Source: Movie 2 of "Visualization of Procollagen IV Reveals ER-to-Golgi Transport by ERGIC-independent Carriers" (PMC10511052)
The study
The authors express fluorescently tagged secretory proteins in living HT-1080 human sarcoma cells and film their traffic between the endoplasmic reticulum (ER) and the Golgi complex. Their main cargo is GFP-tagged procollagen IV; α1-antitrypsin (α1AT), a small soluble secretory protein, is the conventional cargo used for comparison.

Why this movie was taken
It is the comparison film with GFP-α1AT (green, the only channel). The GFP signal in the Golgi area was photobleached with a laser just before the film, so that cargo heading to the Golgi could be told apart from cargo leaving it. Confocal time-lapse; the printed clock reads minutes:seconds, from 00:00 to 04:57, in 100 frames, so about 3 s apart; time zero is presumably just after bleaching. Scale bar 5 µm. A cyan arrow drawn by the authors points at one green spot in the first frame. The identification rests on the caption and file order; the frames carry no cargo label.

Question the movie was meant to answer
After the bleach, how does the distribution of GFP-α1AT signal in the cell change over about 5 min, and how do individual green structures behave?

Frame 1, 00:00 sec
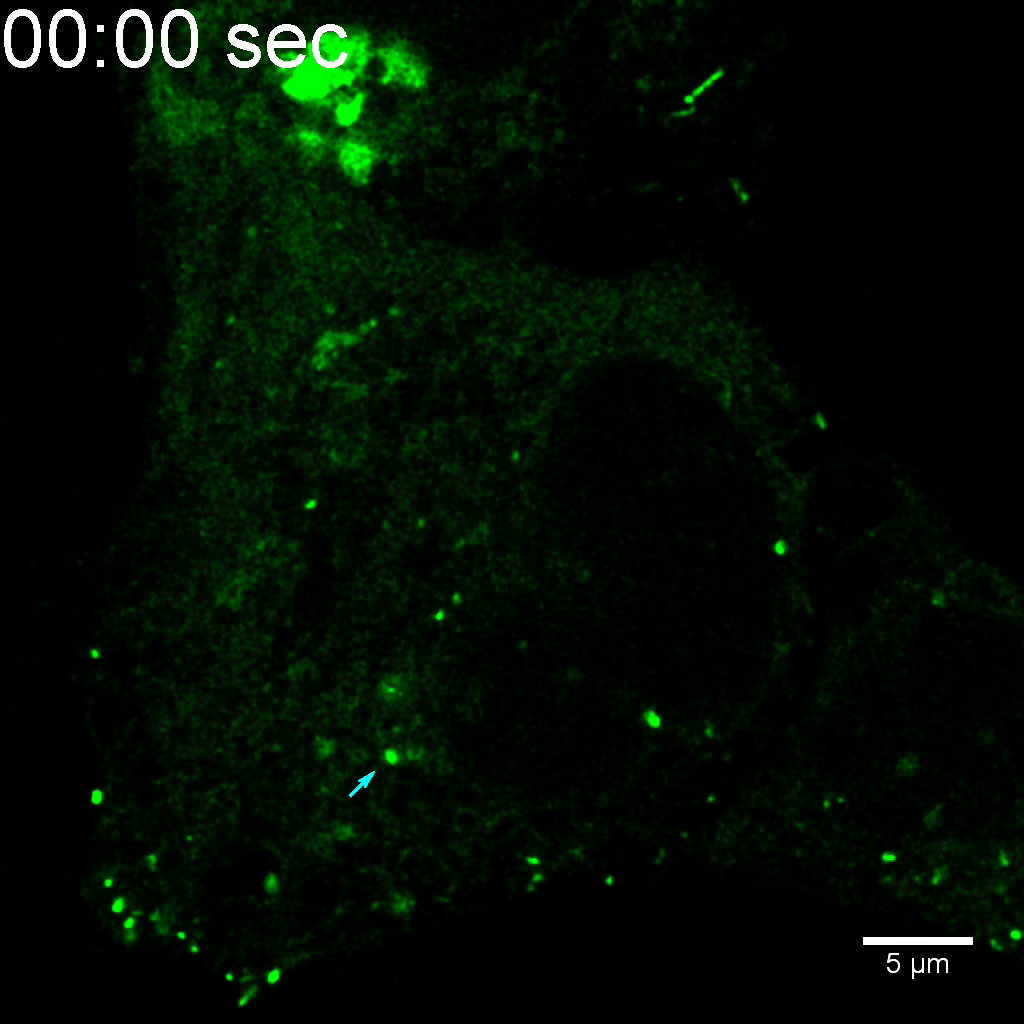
This HT-1080 cell is making GFP-α1AT, a small soluble protein that folds in the ER lumen. In other mammalian cells, such cargo gathers at ER exit sites, where COPII helps form carriers, then moves through the ER-Golgi intermediate compartment to the Golgi. Post-Golgi carriers take it on to the plasma membrane. Bleaching the Golgi pool makes the route readable: signal that returns there must come from unbleached cargo, mainly in the ER, while carriers leaving the Golgi after the bleach should be dim.

At time zero the ER is still loaded, its GFP-α1AT forming a fine mesh through the cytoplasm and a faint rim around the dark nucleus and a smaller dark lobe, or second nucleus, below it. No Golgi ribbon stands out beside the nucleus; the cytoplasm there is no brighter than ER, as a bleached Golgi should be. A weak cluster of spots farther out, beyond the nucleus's upper left side, could be intermediate compartment, endosomes or a Golgi fragment that escaped the bleach. The intense cluster farther up is probably a neighbour's unbleached Golgi.

Compact puncta are scattered through the cytoplasm, including the arrowed one, and crowd at the cell's lower left corner. They could be ER exit sites, ER-to-Golgi carriers, or post-Golgi carriers that left before the bleach; those at the edge are more likely the last. One still frame cannot show their direction or identity.

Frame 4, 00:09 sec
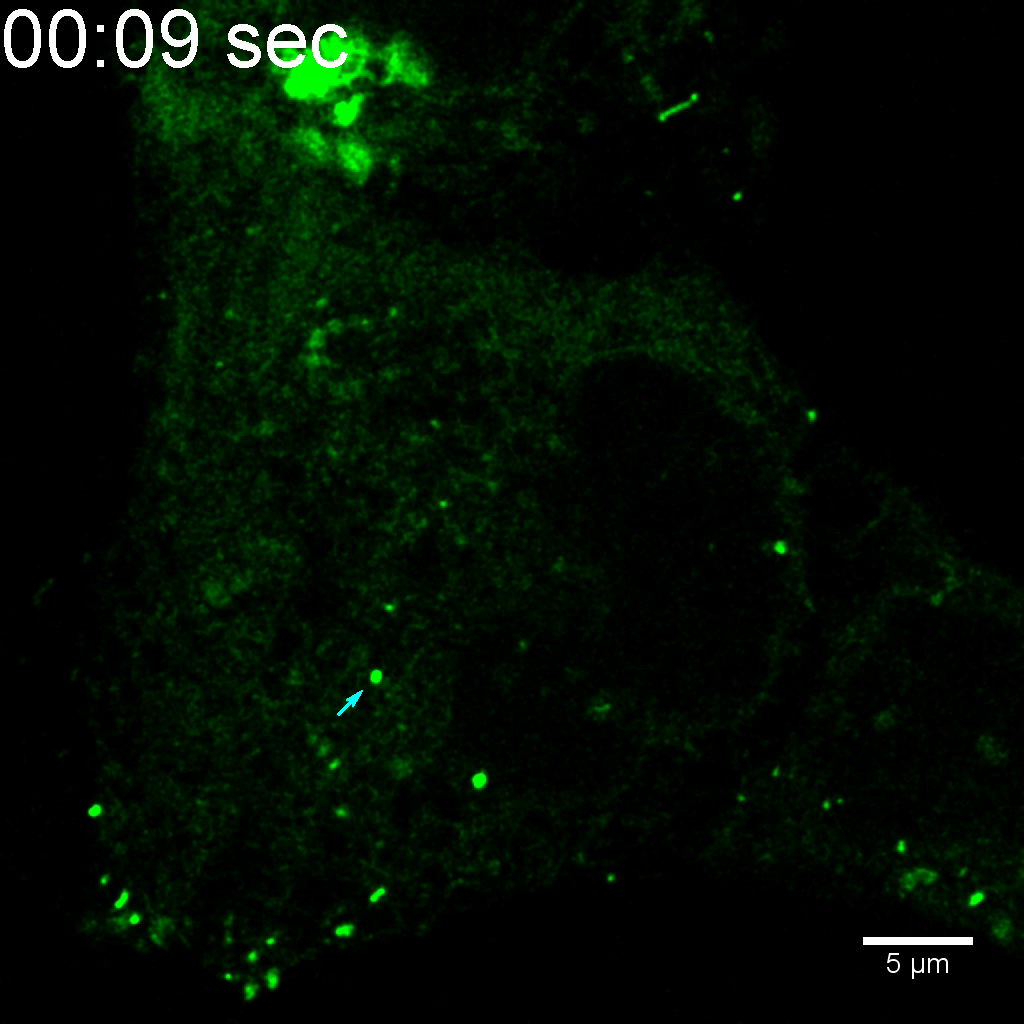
The arrowed structure is now behaving like a free carrier with motor-driven transport rather than a fixed ER exit site. It shifted only about 1 µm per step for the first 6 s, then covered roughly 4 µm in the last 3 s, heading deeper into the cytoplasm, broadly toward the nucleus's left side. That run, near 1.4 µm/s, would be too long and fast for ordinary diffusion of a vesicle and fits microtubule transport, perhaps by dynein. The link rests on the authors' arrow, though: another bright carrier sat within 1 µm of the end point at 3 s and was lost at 6 s, so a swap of two carriers is possible.

Several neighbouring puncta also moved or vanished, some probably leaving the focal plane, while the one at the nuclear rim stayed put and could be an exit site. In the neighbouring cell, a tubular carrier about 2 µm long glided without breaking up.

The ER mesh is unchanged, and no ribbon has emerged beside the nucleus, so little cargo has refilled the Golgi in 9 s.

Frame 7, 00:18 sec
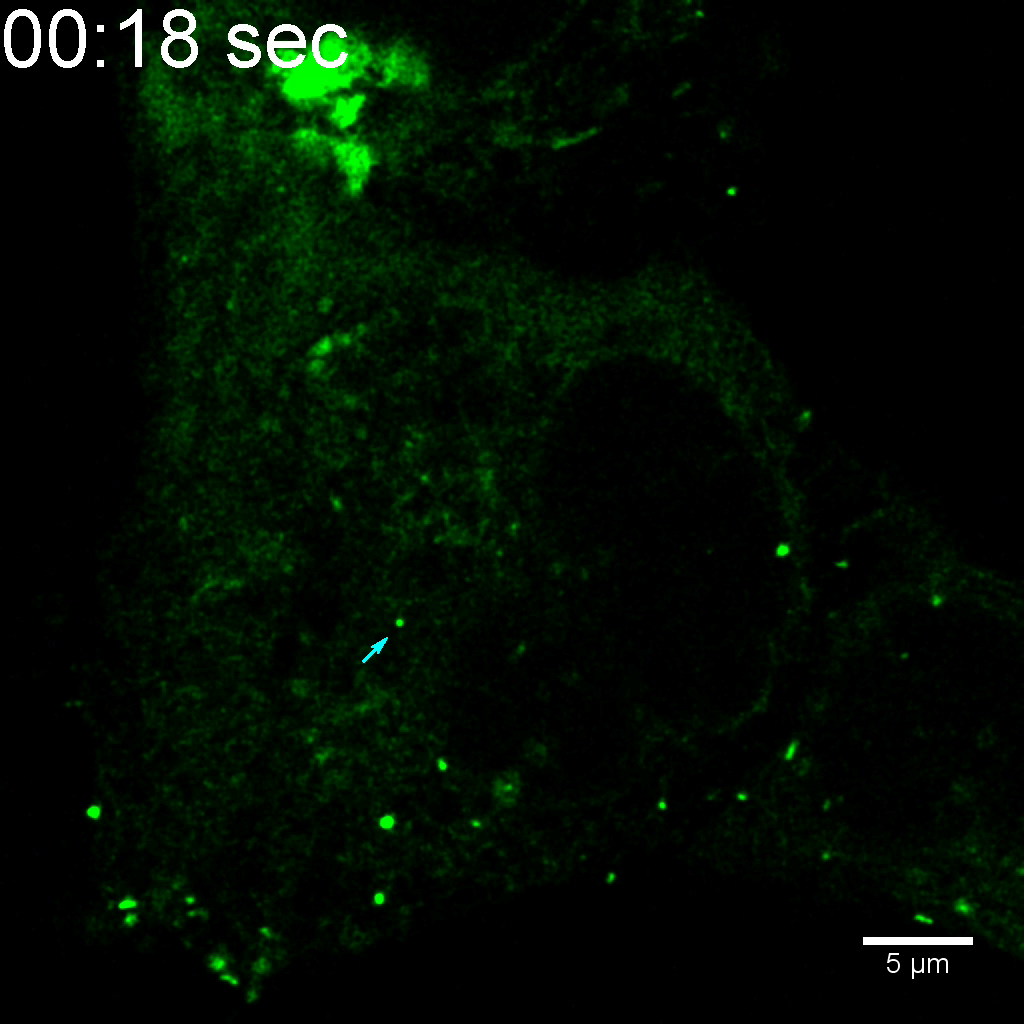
The arrowed α1AT carrier keeps travelling inward, but in short, slower steps: just under 1 µm in each of the first two 3 s intervals, then about 1.5 µm (0.3-0.5 µm/s). It turns from a sideways step toward the mottled cytoplasm beside the nucleus. Fast and slow phases with a turn suit a cargo that pauses, changes motors or switches microtubule tracks. It also becomes smaller and dimmer in the last two frames, most simply because it is leaving the focal plane; cargo loss cannot be excluded.

That mottled area is starting to look like the bleached Golgi taking up new cargo. By 15-18 s short faint strands emerge along its side nearest the nucleus and at its lower end, where just after the bleach there was only ER-like haze, while ER elsewhere has not brightened. The weak cluster farther out only flickers.

Not every punctum is mobile. Those at the nuclear rim and left cell edge stay nearly in place, as exit sites or tethered carriers might. Others appear and vanish between frames, so 3 s sampling cannot link them reliably. The corner cluster rearranges without clearly emptying.

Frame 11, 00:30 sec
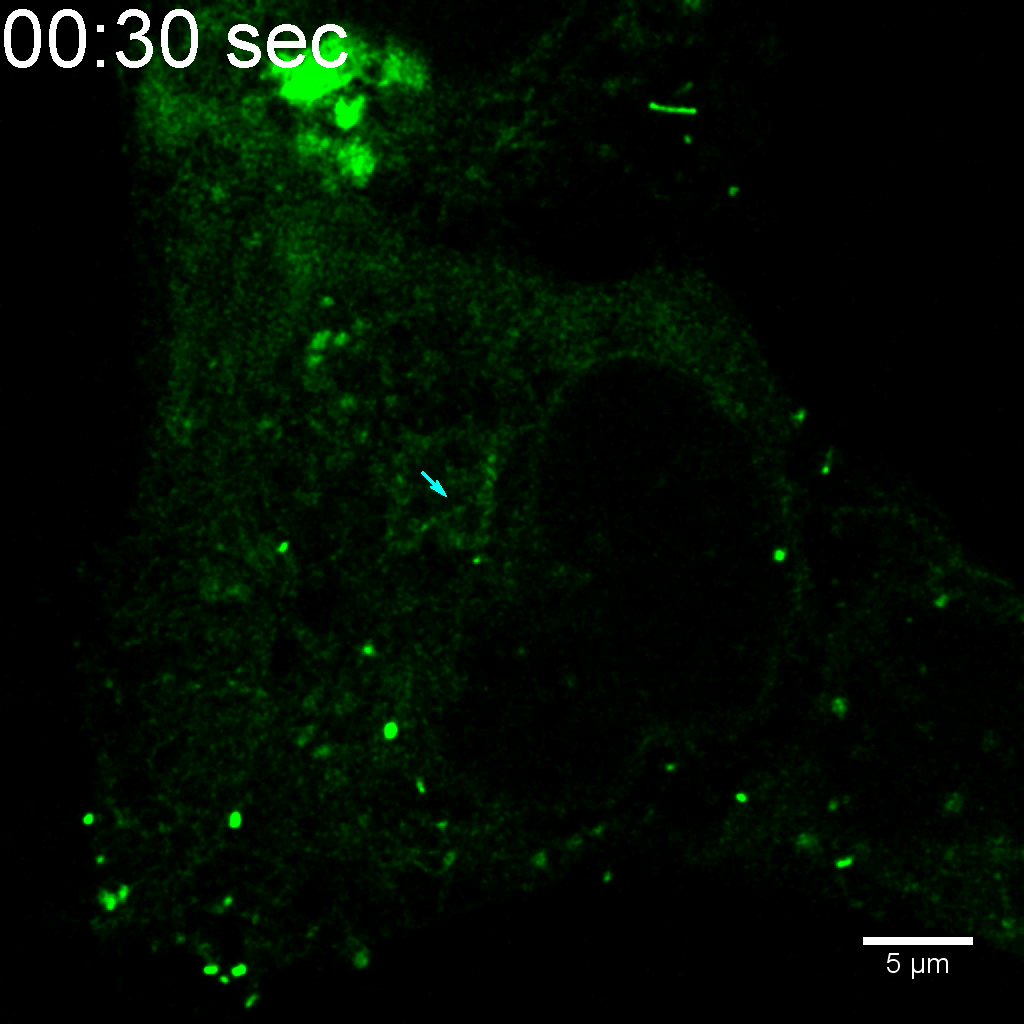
The arrowed α1AT carrier now reaches the faint, net-like membranes beside the nucleus, and its separate spot is lost there. It covers about 2.5 µm by 21 s, 1 µm by 24 s and 1-2 µm by 27 s, when two puncta under 1 µm apart could each be it; alternating fast and slow steps again fit motor-driven travel inward along microtubules. It brightens again after 21 s, so its earlier dimming was not lasting cargo loss. By 30 s no distinct spot lies where the arrow points. Fusion and dilution of its cargo into the compartment would explain this, but so would leaving focus or moving to a nearby small punctum.

The net-like area is very probably the bleached Golgi: its strands are now about a third brighter than just after the bleach, more than they flicker from frame to frame, while the ER around has not gained. Unbleached α1AT has therefore begun to arrive within half a minute. One carrier this small would add little of that gain, so much of it must come in other carriers, most too small or dim to follow.

Elsewhere, the nuclear-rim and left-edge puncta hold their places, while the larger bright ones shift too far between frames to link safely.

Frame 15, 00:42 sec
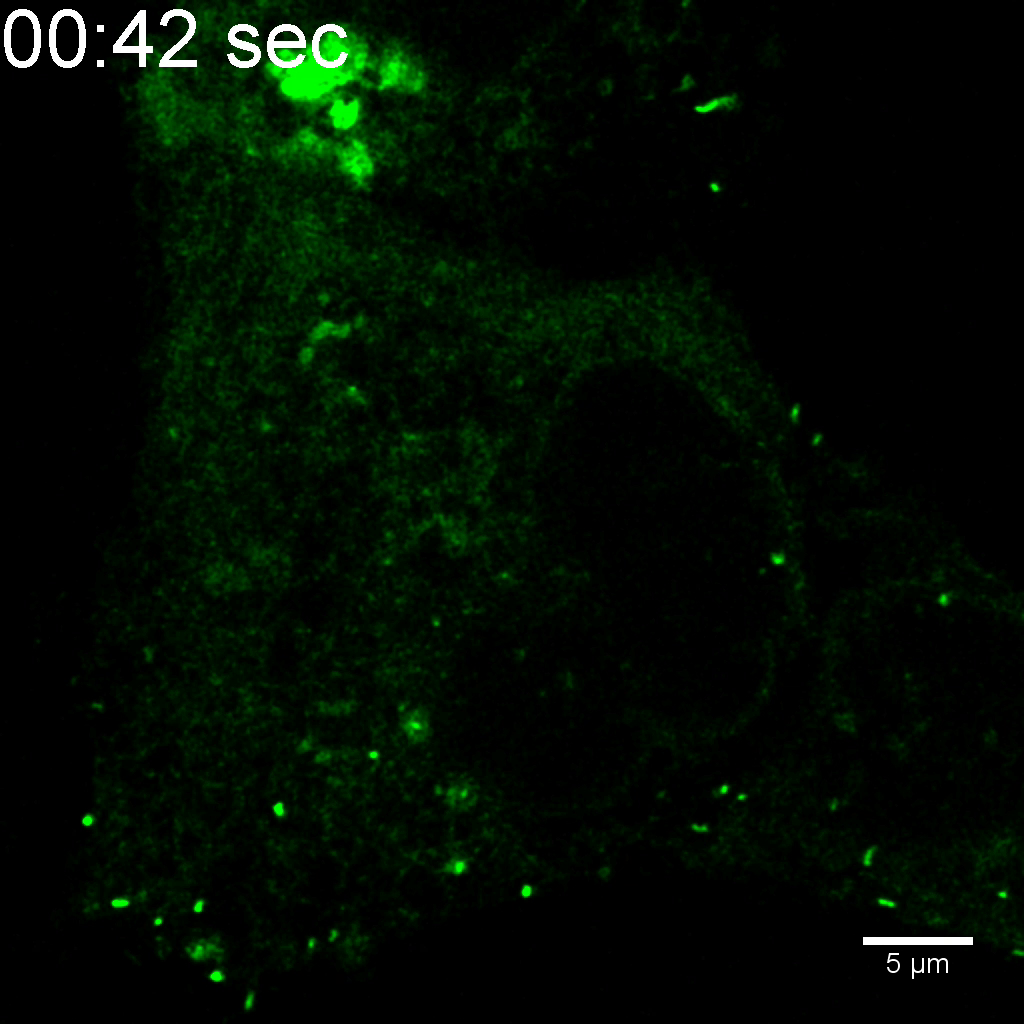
The arrowed α1AT carrier now behaves as if it has docked: after running several micrometres inward, it stays within about 1 µm of the same spot in the net-like membranes beside the nucleus. No distinct punctum is visible there at 33 or 36 s, a small sharp one appears at 39 s, and it is gone at 42 s, when the authors' arrow also ends. If it is the same carrier, its loss at 30 s was not final fusion; it had probably slipped out of focus. Delivery into the Golgi between 39 and 42 s is plausible, and the membranes there stay faintly outlined, but one carrier's cargo would not stand out against the flicker.

Nearer the lower side of the nucleus, two carriers acquire halos over 1 µm wide. Exocytosis might release α1AT this way, but freely diffusing cargo should disperse quickly, whereas the first halo is still present 9 s after appearing. Defocus or cargo trapped beneath the cell fits better.

The ER haze is not measurably depleted.

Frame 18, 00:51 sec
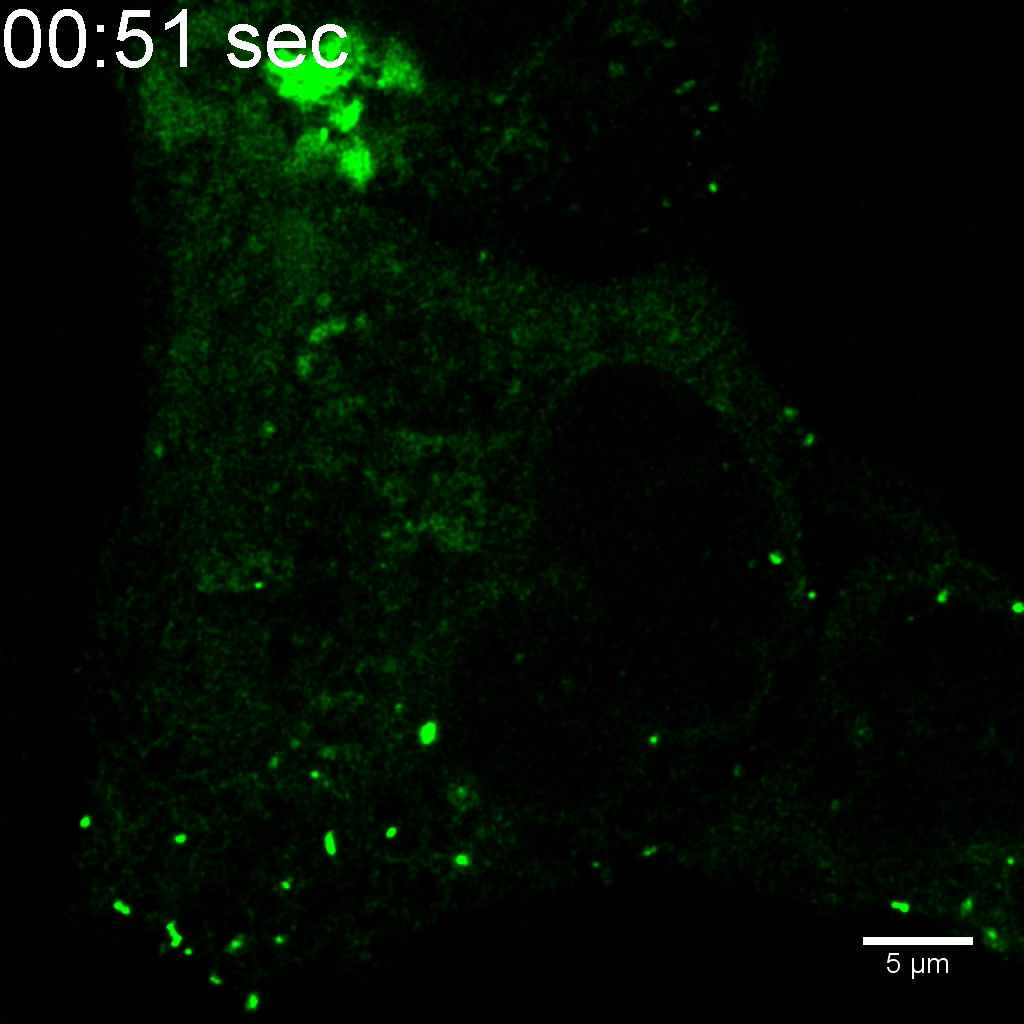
The large carrier beside the lower side of the nucleus now appears to have been out of focus, not releasing its α1AT. Its halo thins as it shifts about 1.5 µm toward the nucleus by 45 s, tightens by 48 s, and gives way to a bright, compact punctum by 51 s. If this is one carrier, as its short steps suggest, it kept its cargo, which argues against the exocytosis I considered. The second halo stays put and faint, so it remains unexplained; a tethered carrier below the focal plane is possible.

Another carrier nearer the lower edge moves about 1.2 µm in the last 3 s and lengthens along its path, as membrane pulled by a motor might. Carriers at the nuclear rim and left edge still hold position.

In the neighbouring, unbleached cell, the tubular carrier is still bright at 45 s, with a fuzzy fan around its leading end, and is abruptly lost by 48 s. Fusion of the tubule's tip with the plasma membrane could look like this, but so could its tip tilting out of focus before the rest follows; fission is less likely, as no fragments of similar brightness remain.

The Golgi membranes brighten little over these seconds, but their lower end now forms a recognizable arch. The ER mesh shows no clear change.

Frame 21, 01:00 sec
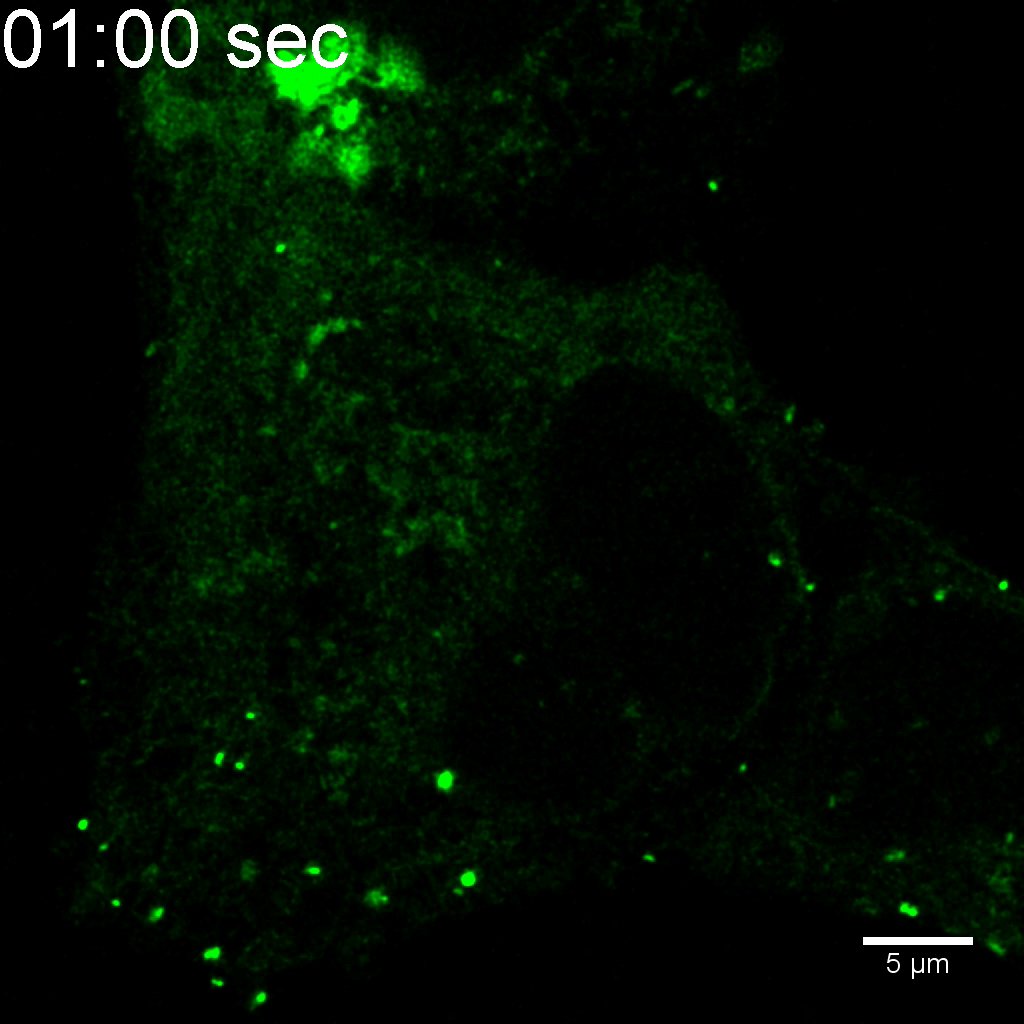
Unbleached α1AT still travels in discrete carriers while the Golgi slowly refills. Two small carriers beside the nucleus best suggest inward traffic: if the pairs at 54 and 57 s are the same, each moves about 2.5-3.5 µm toward the Golgi membranes, near 1 µm/s, a speed that fits microtubule motors. By 1:00 only a faint spot remains there, several micrometres short of those membranes, so their delivery is unproven.

The large carrier does the opposite, moving toward the lower edge along the nucleus in shrinking steps of about 1.1, 0.9 and 0.6 µm. It stays compact and bright, further evidence that it has not released its cargo. The neighbouring halo persists through 57 s and is lost by 1:00, with the carrier about 1 µm away; fusion, dispersal and leaving focus are all possible.

Near the edge, what may be the elongated carrier looks two-lobed, then like two puncta, then one. Fission is possible, as are two passing carriers. Nuclear-rim and left-edge puncta hold position. The Golgi membranes are now about half again as bright as just after the bleach, a slow gain that no single arrival explains.

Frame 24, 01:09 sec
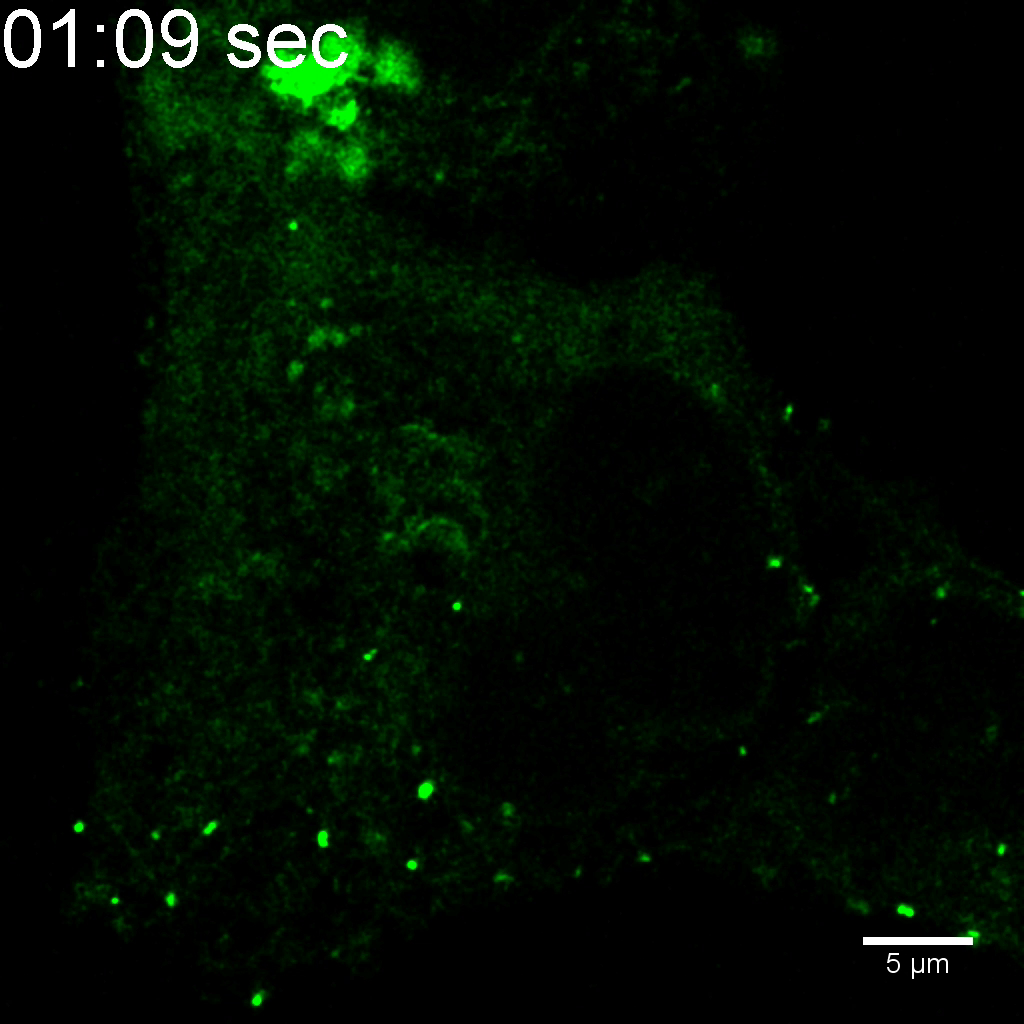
The Golgi keeps refilling with α1AT while carriers run toward it, though no arrival is caught. Its membranes show a clearer curved lower edge and are about two-thirds brighter than just after the bleach; a brief brightening of the whole field at 1:03 does not account for this, since the gain remains at 1:09. An elongated carrier below them is first distinct at 1:03, moves about 1 µm toward them by 1:06 and is gone from there by 1:09. A similar elongated carrier then lies about 2.5 µm farther out, so it may have reversed rather than delivered. A second small carrier on the same side stays put from 1:06 to 1:09, as if paused or tethered.

The large carrier reverses, moving about 0.7 µm, then 1.5 µm, then 1.1 µm back. It spreads into a halo at 1:06 but is compact and bright again by 1:09, further support for defocus rather than release.

Near the lower edge, two elongated carriers each shift about 1 µm inward in the last 3 s, if correctly linked. Brief inward steps say little about destination: carriers between ER and Golgi also move both ways on opposing microtubule motors (PMC4021352), and post-Golgi carriers may do the same. Nuclear-rim and left-edge puncta hold.

